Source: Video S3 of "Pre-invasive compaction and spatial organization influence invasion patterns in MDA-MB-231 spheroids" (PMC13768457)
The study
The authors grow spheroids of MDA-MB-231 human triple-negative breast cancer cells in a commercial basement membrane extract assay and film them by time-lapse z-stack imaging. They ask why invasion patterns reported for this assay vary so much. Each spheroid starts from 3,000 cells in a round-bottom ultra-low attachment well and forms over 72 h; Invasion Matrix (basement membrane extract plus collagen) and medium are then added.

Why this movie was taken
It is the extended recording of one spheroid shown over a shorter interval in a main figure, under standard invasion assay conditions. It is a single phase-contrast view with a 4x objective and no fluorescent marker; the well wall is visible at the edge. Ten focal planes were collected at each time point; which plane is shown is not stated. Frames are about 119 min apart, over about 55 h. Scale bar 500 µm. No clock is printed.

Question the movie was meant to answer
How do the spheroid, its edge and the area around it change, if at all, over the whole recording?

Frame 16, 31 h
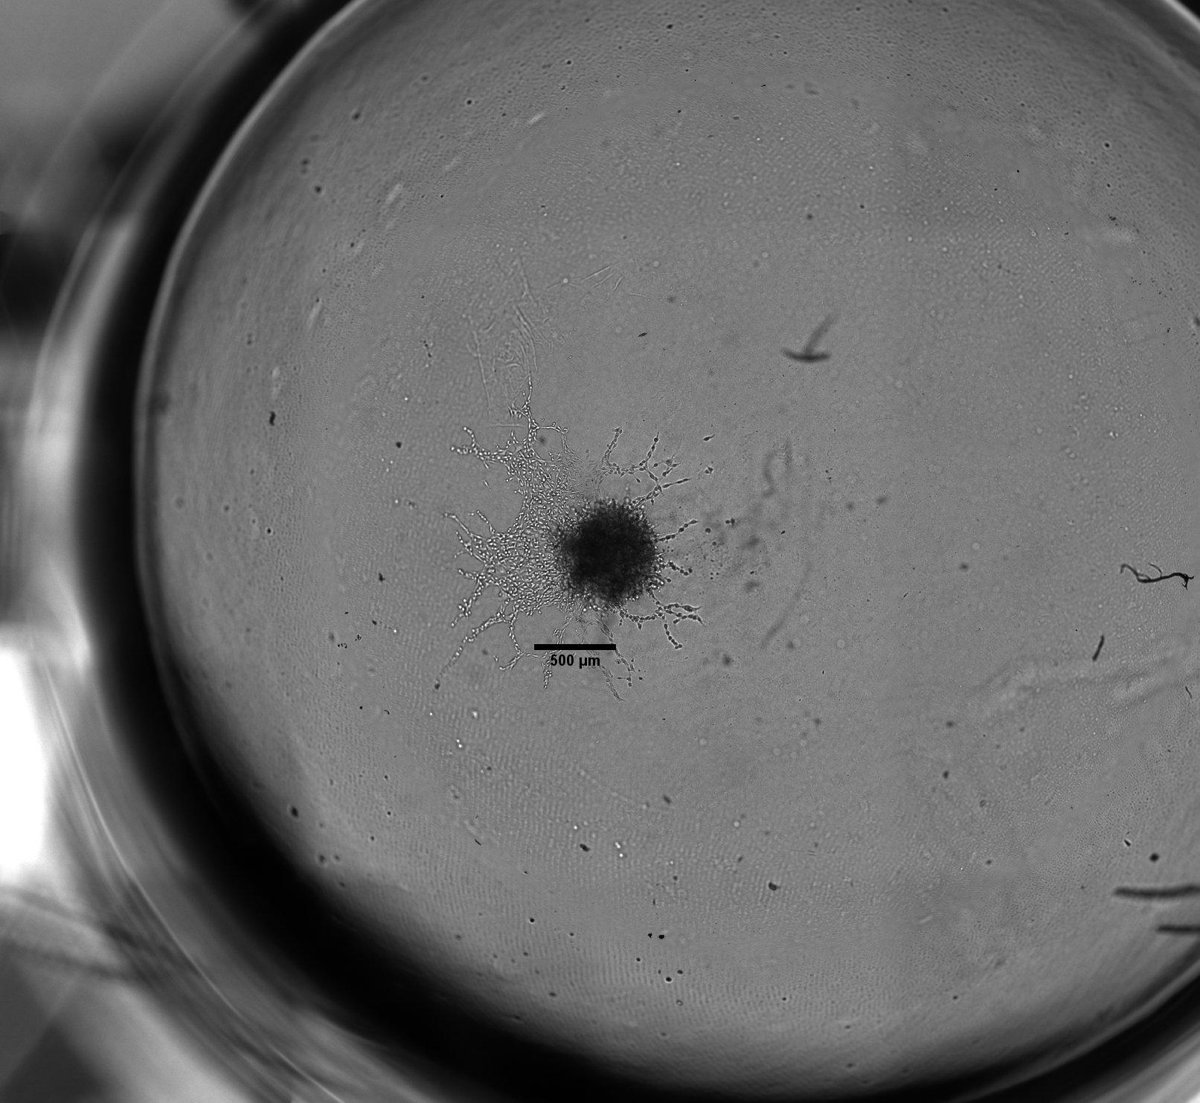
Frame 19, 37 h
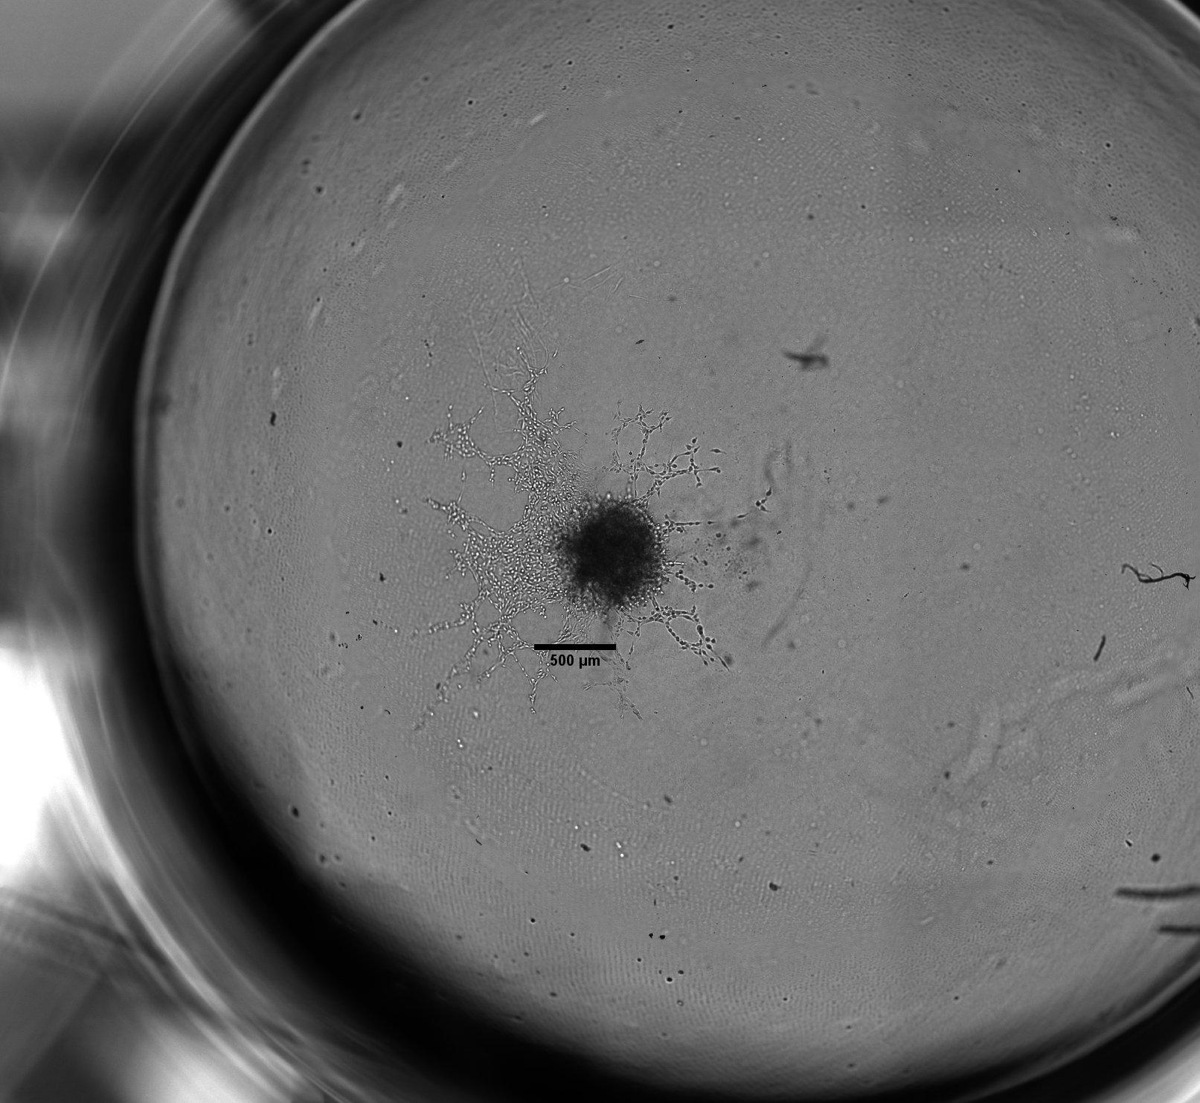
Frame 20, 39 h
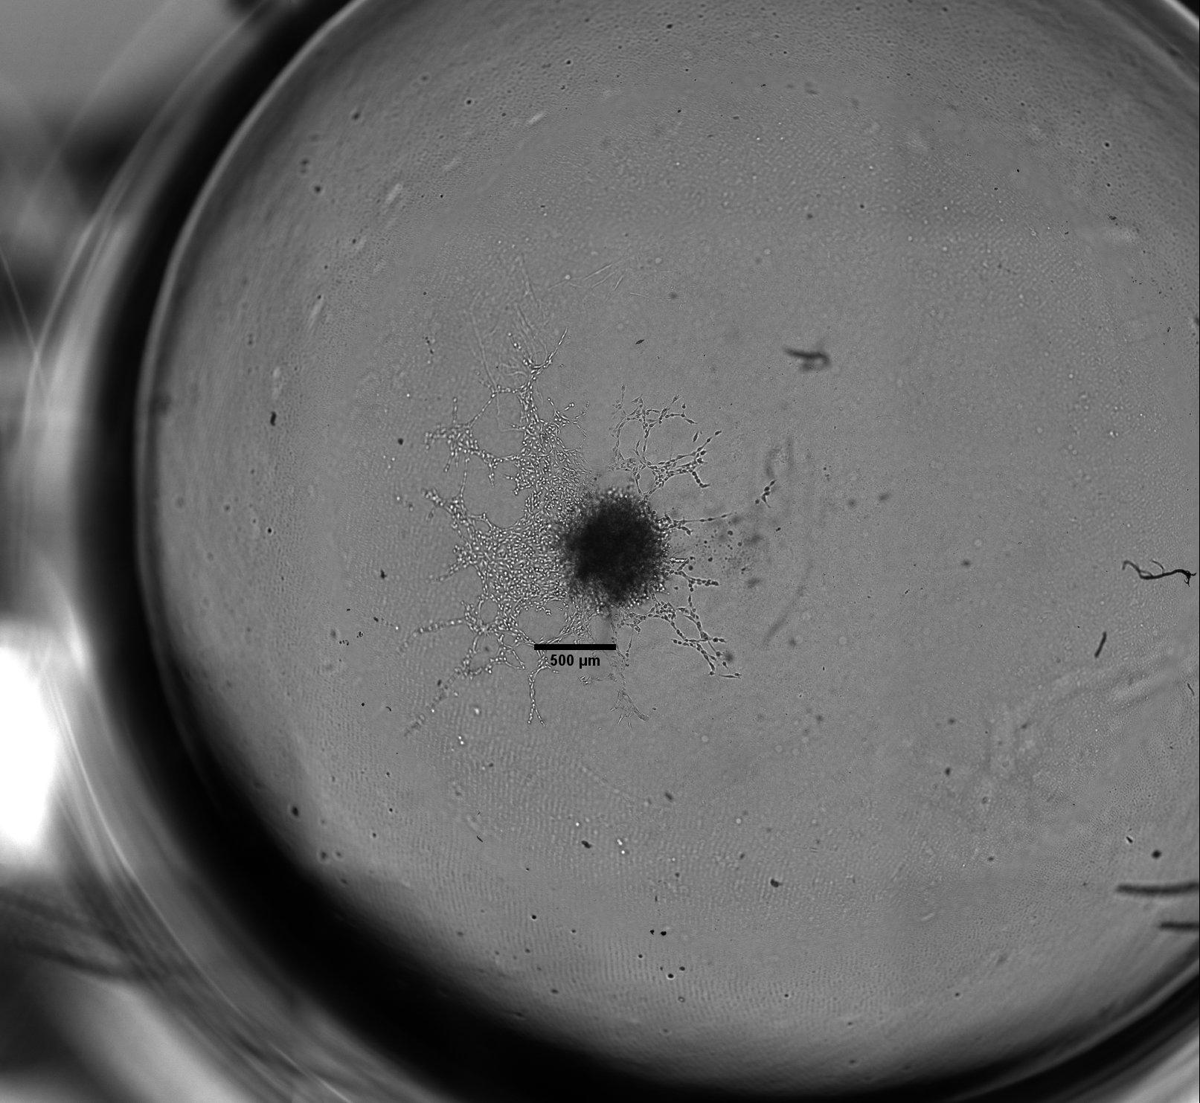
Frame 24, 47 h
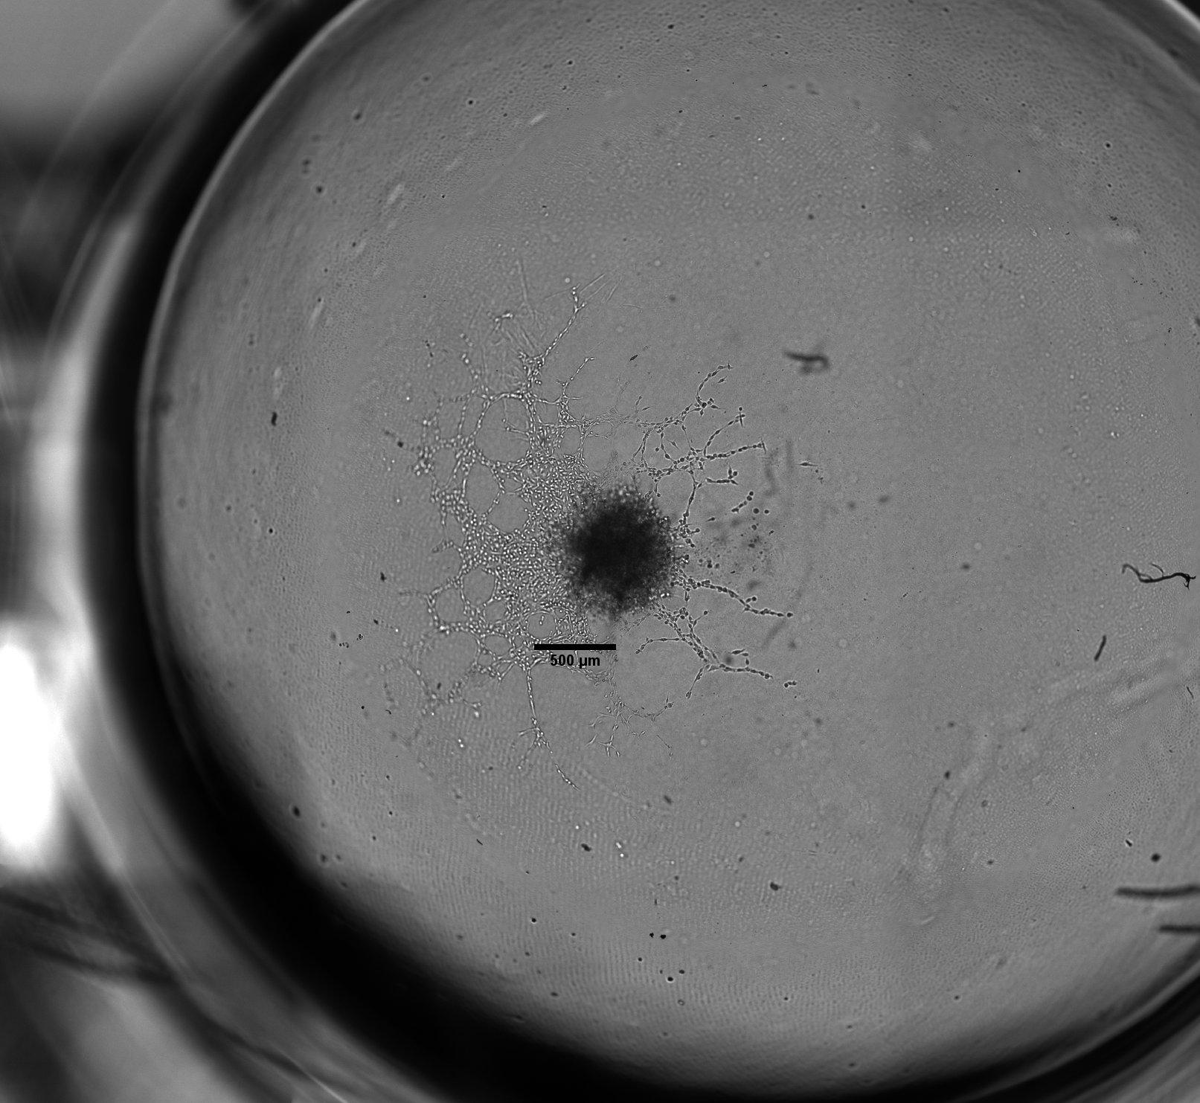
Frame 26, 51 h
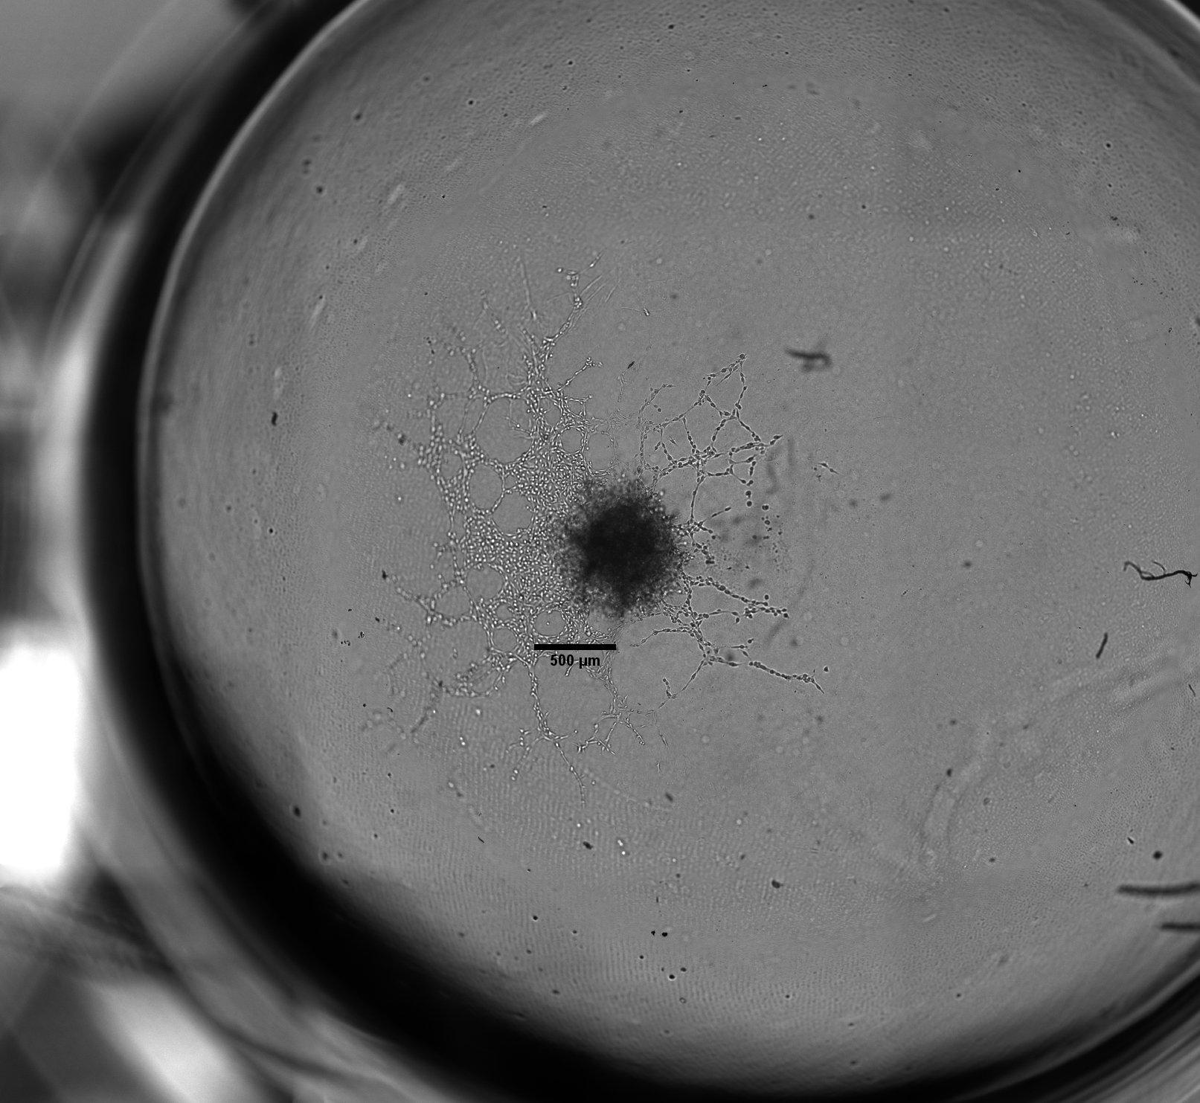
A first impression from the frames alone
Late, long-range gel movement accelerates, as if the gel were slipping or detaching. Seen and measured in the notes: a body that began 1.4 mm away had moved about 40 µm by 31 h but about 330 µm by 55 h, including about 65 µm in only 4 h, while floor marks stayed put. Established: in a well-anchored elastic gel, displacement from a local puller falls with distance, although fibrous gels transmit force farther. Inference: steady growth in cell number alone may not give such a late acceleration. Yielding, plastic fibre alignment, proteolytic softening or loss of floor adhesion could let a large piece of gel slide inward.

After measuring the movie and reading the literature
Distant gel moves inward faster as cells spread
In one film of a breast-cancer spheroid, specks in the gel more than a millimetre away drift inward ever faster as the invading cells spread toward them, and the spread of the cells could account for this without the gel slipping or detaching, although slipping was not ruled out.

What cannot be settled comes first. Whether this gel slipped, flowed or was simply pulled needs a recoil test (killing or relaxing the cells) and depth information. Neither exists here.

What is seen: gel around this one spheroid creeps inward, late and from far away. The spindle the reader named, 1.41 mm from the core, moved 44 µm by 30 h and 331 µm by 54 h, its speed rising smoothly to 16 µm/h; 130 floor marks stayed put to 3.3 µm. It is the extreme end of 66 inward-moving features, which were selected because they moved.

The reader's test gave a mixed answer. Displacement falls with starting radius in 4 of 4 sectors throughout, weakly at the bottom, but the decay flattens with time in all four. By 46-54 h, speeds are nearly flat with radius in 3 of 4 sectors (46 tracks). The reader's refuting condition is therefore not met, and slip is not excluded.

It is, however, unnecessary. A fixed-strength pull summed over the cell-covered area, fitted only to the earlier half, predicts the total late speed within 2%. The named body's speed follows invaded area (r = 0.98) as the cells close from 940 to 150 µm. Motion is detected later farther out in 4 of 4 sectors (87 features), with cells typically 500 µm away. In the top sector, inner gel slows while outer gel speeds up.

The evidence against this reading is real. The pull model explains half the variance, a quarter late, and its exponent was chosen among five. A fixed detection threshold would make weak, distant motion look late anyway. Peak-speed time follows radius in only 1 of 4 sectors, and the named body never slows. Speed at a given distance (200-400 µm) from the cell edge at least doubles with time, and an elastic version under-predicts late motion 1.3-fold. Softening, plastic rearrangement or rising contractility may well contribute.

Two other movies tracked both show inward gel motion; neither shows the strong acceleration. The source paper, read as text and legends because no figure could be opened, reports late gel movement following local protrusion emergence in another spheroid and calls it local rather than global. It does not track gel in this movie. Published collagen work shows accelerating contraction and a flattening displacement profile captured by an elastic model. What is new is the detailed time course in one spheroid: a case of a known kind.

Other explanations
1) Large-scale slip or loss of floor adhesion (about 0.12): for, speeds at 46-54 h are near flat with radius in top, left and bottom (46 tracks, bin medians 4.4-7.8 µm/h over 1.1-2.4 mm; many of the bottom tracks lie on one line feature and are not independent), and the fitted displacement exponent flattens in 4 of 4 sectors (top -6.9 to -3.9, left -9.8 to -6.0, bottom -4.6/-6.0 to -2.3, right -3.0 to -2.3). So the reader's own refuting condition, an unchanged decay with displacement scaling simply with area, is NOT met (body displacement goes as area^2.2). Against: displacement still falls with radius in 4 of 4 sectors at all times (weakly at the bottom, -0.23 to -0.40), no step in the body's speed, inner gel slows while outer gel speeds up in one sector, and flattening is expected once the cell edge reaches 1.2-1.7 mm. 2) Yielding, plastic alignment, proteolytic softening, strain stiffening or rising contractility added to the spreading pull (about 0.23): for, the elastic version falls short and speed near the edge rises with time; against, the rate version needs no such change on average. 3) Drift, stitching, focus (under 0.02): floor fixed to 3.3 µm. 4) The spindle being a migrating cell (about 0.03): keeps its shape and moves opposite to the invading cells, along with neighbouring gel features.

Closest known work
Nearest: PMC13768457 (source, text opened): same assay, late gel inflow after local protrusion emergence. Left as new: only the frame-by-frame acceleration and radius dependence in this one spheroid. PMC4896628 (opened passages): CT26 in collagen; contraction accelerates, peaks at 30-33 h, then slows to 0.1 µm/h while invasion continues. Same: accelerating inward flow over a widening region. Different: measured within 100 µm of the spheroid, contraction precedes invasion, late slowdown. PMC7192581 (opened passages): inward deformation grows monotonically, about 200 µm near the surface at 24 h; the displacement-distance curve flattens progressively and an elastic strain-stiffening model captures it, so flattening alone does not show slip. PMC7854660 (opened passages): position-dependent contraction to 24 h; proposes a contractility inhibitor to separate plastic from elastic. PMC11069407 (abstract opening only): far-field contraction before invasion. One search for gel detachment or slip gave nothing relevant; that is not proof of absence.

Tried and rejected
Kernel exponents 1, 3, 4, 5: late obs/pred 1.21, 1.59, 2.84, 3.9. Elastic displacement-proportional model, n=2: 1.32. Peak-speed time against radius: significant only at the top (0.53, p=0.02), not right, left or bottom, so a travelling wave is not established. The bright ridge moving at lower right was considered as a peeling gel edge; 122 of 145 spots there are static and it remains unexplained. Apparent tracks near 2.9-3.2 mm at the left wall are wall optics, excluded. Tracking of Video 3 returned nothing. Not done: a test separating truly later onset from a common time course with weaker far motion.

